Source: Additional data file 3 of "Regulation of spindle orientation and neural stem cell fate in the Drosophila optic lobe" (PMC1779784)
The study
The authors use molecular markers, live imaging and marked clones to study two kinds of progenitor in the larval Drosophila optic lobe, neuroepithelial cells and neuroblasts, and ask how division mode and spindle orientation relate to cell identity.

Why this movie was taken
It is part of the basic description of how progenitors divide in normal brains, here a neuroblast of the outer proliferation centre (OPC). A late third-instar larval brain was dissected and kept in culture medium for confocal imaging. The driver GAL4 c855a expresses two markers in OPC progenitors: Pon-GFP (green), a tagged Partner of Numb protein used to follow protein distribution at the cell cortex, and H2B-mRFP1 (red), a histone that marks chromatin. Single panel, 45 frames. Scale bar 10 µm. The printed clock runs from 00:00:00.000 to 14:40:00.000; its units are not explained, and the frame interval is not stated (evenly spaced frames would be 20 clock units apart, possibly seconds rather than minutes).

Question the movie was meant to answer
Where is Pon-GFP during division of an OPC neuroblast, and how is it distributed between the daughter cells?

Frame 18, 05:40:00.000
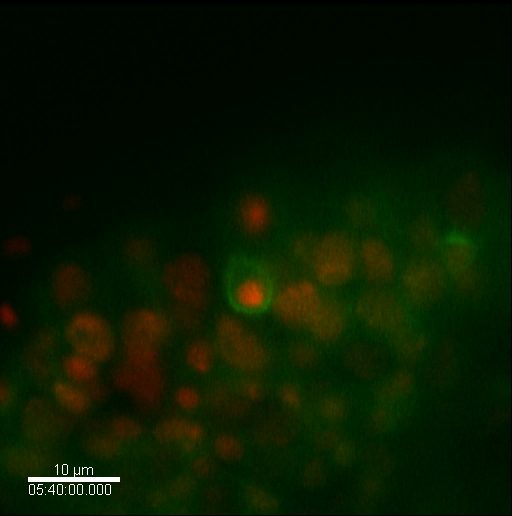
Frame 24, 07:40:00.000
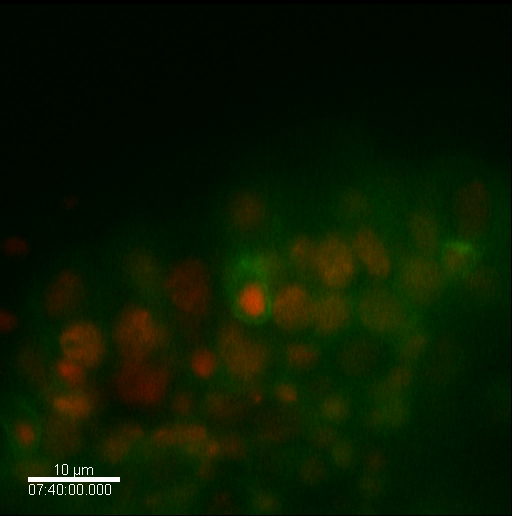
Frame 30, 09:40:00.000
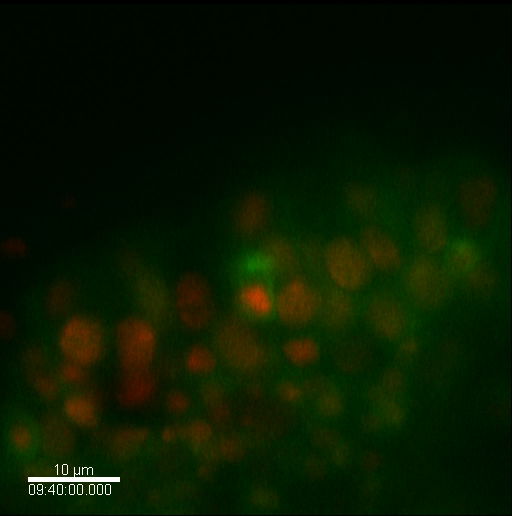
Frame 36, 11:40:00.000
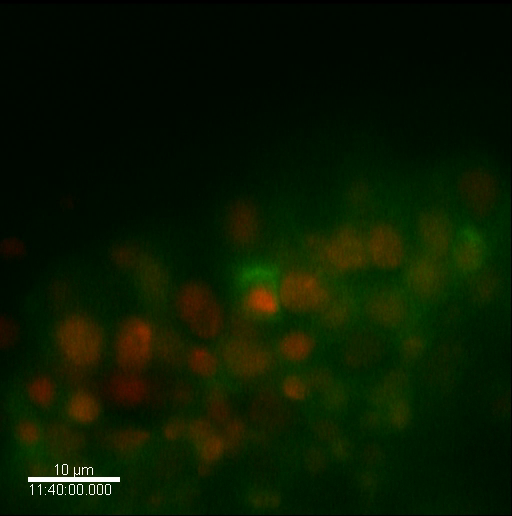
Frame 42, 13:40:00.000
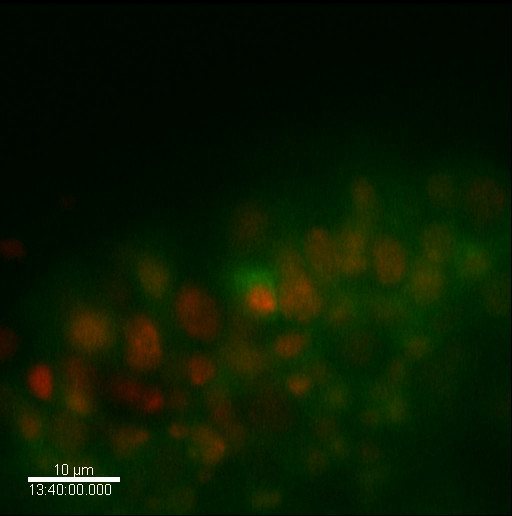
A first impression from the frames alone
Inherited Pon leaves the deep pole and becomes strongest at the side facing the sister. Seen: the Pon-GFP ring of frames 16-18 loses its sister-facing sharpness, then its deep rim fades (frames 24-30). Meanwhile a sister-facing patch brightens and flattens into a band with faint side walls (frames 29-38). The final pattern is opposite to the metaphase crescent within the cell that inherited it. Brightening argues against deep loss alone. Inference: Pon could flow along the cortex, be recruited at the new contact or midbody remnant, or sit on a contact membrane turning into focus.

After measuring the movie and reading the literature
Inherited fate protein gathers facing the sister cell
After a fly brain stem cell hands the fate-adaptor protein Pon to its small daughter, the protein lines that daughter's whole edge and then becomes brightest on the side facing the stem cell; this was clear in 2 of 5 stem-cell divisions, suggestive in 2 and unclear in 1, and its cause is untested.

The cause of this finding could not be tested: the files hold no membrane marker, midbody marker, z-stack or photoconversion. What can be judged is the pattern, in five neuroblast divisions chosen by eye: two clear, two weak, one unclear.

An optic lobe neuroblast places Partner of Numb (Pon) at its inner pole before dividing, so that the small inner daughter, the ganglion mother cell, inherits it. In the main movie Pon-GFP then closes into a ring around the new cell (frames 14-16). The deep rim fades and the side facing the sister brightens into a patch, later a flat band. The deep rim falls from 74-81 grey levels to about 60 while the sister-facing peak climbs from 58 to 108. Counted from the closed ring, the sister-facing share rises from 0.40-0.43 to 0.67, with the in-plane sum roughly level until about frame 42. The band is about 1.15 times brighter than any earlier sampled maximum. Saturation, bleaching and repeated frames do not explain it.

A background neuroblast in the symmetric-division movie repeats the order: crescent, ring, then a wedge on the sister side, reaching 219 against an earlier maximum of 180. Its upper share rises only from 0.46 to 0.59 and is back at 0.47 by frame 24. Two background cells in the other movie show weaker spots, confounded by drift or loss of the daughter from the plane. The featured cell there is unclear. One symmetric neuroepithelial division forms a contact line dimmer than its own crescent, a weak control because neighbours overlap.

In the main cell the outer nucleus fades by frame 24, so tilt or focus may contribute. The second clear cell makes it an unlikely sole cause. There a loop above the nucleus precedes the wedge, which favours compacted membrane at the old cleavage site. Flow or selective recruitment is possible, but no patch was followed from the deep pole.

The passages read describe segregation only, and Figure 3, the Pon-GFP division figure, stops at telophase. Figures 2 and 4-6 were not opened. The nearest published result is that the contact between a larval neuroblast and its newest daughter carries the midbody, actin and PIP2-marked membrane tubules soon after division, though the tubules extend into the neuroblast. What is left as new is Pon at this contact, apparently on the daughter's side.

A neutral membrane marker and a midbody marker beside Pon-GFP, in full 3D and in more cells, would decide between membrane shape and true reversal of inherited polarity.

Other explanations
1. Contact membrane tilting or drifting into focus. For: outer nucleus fades by frame 24, upper outline blurs 18-24; no z information. Against: clear repeat in S4 on another axis and at greater brightness; main in-plane sum roughly level. As sole cause about 0.2.
2. Membrane folding, collapsing upper lobe, residual bridge. For: S4's loop precedes the wedge; tubules known at this interface. Against: tubules lie in the neuroblast; a neuroepithelial contact with Pon on both sides stays dimmer (102-159 in frames 13-30) than its crescent (199-241), but one cell with bright neighbours is a poor control. About 0.5.
3. Cortical flow or selective recruitment of Pon. For: deep loss with sister-side gain. Against: no moving patch was followed; release and rebinding, or local degradation plus synthesis, would look the same. About 0.25.
4. Neighbouring cell signal, bleaching or display effects. Against: continuity with the GMC side walls, no saturation, steady field mean. About 0.05.

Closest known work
Nearest: PMC6138640 (opened): the contact between a larval neuroblast and its last-born GMC has midbody, Septin, PIP2/Rap1-marked membrane tubules, F-actin, Canoe, Cindr, Flare, starting minutes after ring closure. Same place and timing; left as new: Pon, on what looks like the GMC side, arriving after lining the whole GMC.
PMC6524966 (passages): aPKC cap spreads to the furrow at anaphase; other daughter, other protein, earlier.
PMC8174105 (passages): basally directed membrane movement in anaphase and broad progeny contacts.
PMC5783611 (passages): Miranda in daughters; no interface enrichment in the passages returned.
PMC5821850 (passages): Numb/Pon mitotic condensation; nothing on the GMC after division in the passages returned.
PMC8516416 (passages): Par3/Notch clusters at the sister interface in sensory precursors; a parallel only.
PMC2516928 (passages): overexpressed Pon makes Skittles (PI4P 5-kinase) asymmetric in mitotic precursors.

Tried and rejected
Rejected: saturation, bleaching, repeated frames; deep loss alone (sister-side peak rises). Not rejected: focus or tilt as a contributor.
Measurements against the reading: S4 upper share rises only 0.46 to 0.59 and is 0.47 at frame 24; the box includes neighbours. S4 crescent and cup maximum is 126-140 in frames 1-4 but 163-180 on the side wall in frames 5-7, so the wedge's 219 is about 1.2 times the earlier maximum, not 1.6. The S4 profile peak was already 105 at frame 11, at the ring's upper rim. The S4 neuroepithelial contact rises again to 145-159 in frames 26-27. S2 left spot: the box maximum before frame 9 is at another position, so the usable rise is 67 (frame 9) to 94 (11); the fall of that GMC's outer arc (77 to 46-48) is confounded by drift to the image edge. S2 right spot: about 50 (11) to 89 (16), but its GMC left the plane at frames 7-8 and its own crescent was not measured. Featured S2 cell: ring and faint upper edge, bright deep signal remains. In the main cell the peak declines after frame 36.
Eight literature searches found no report of Pon at this contact after division; paywalled work was not searchable.

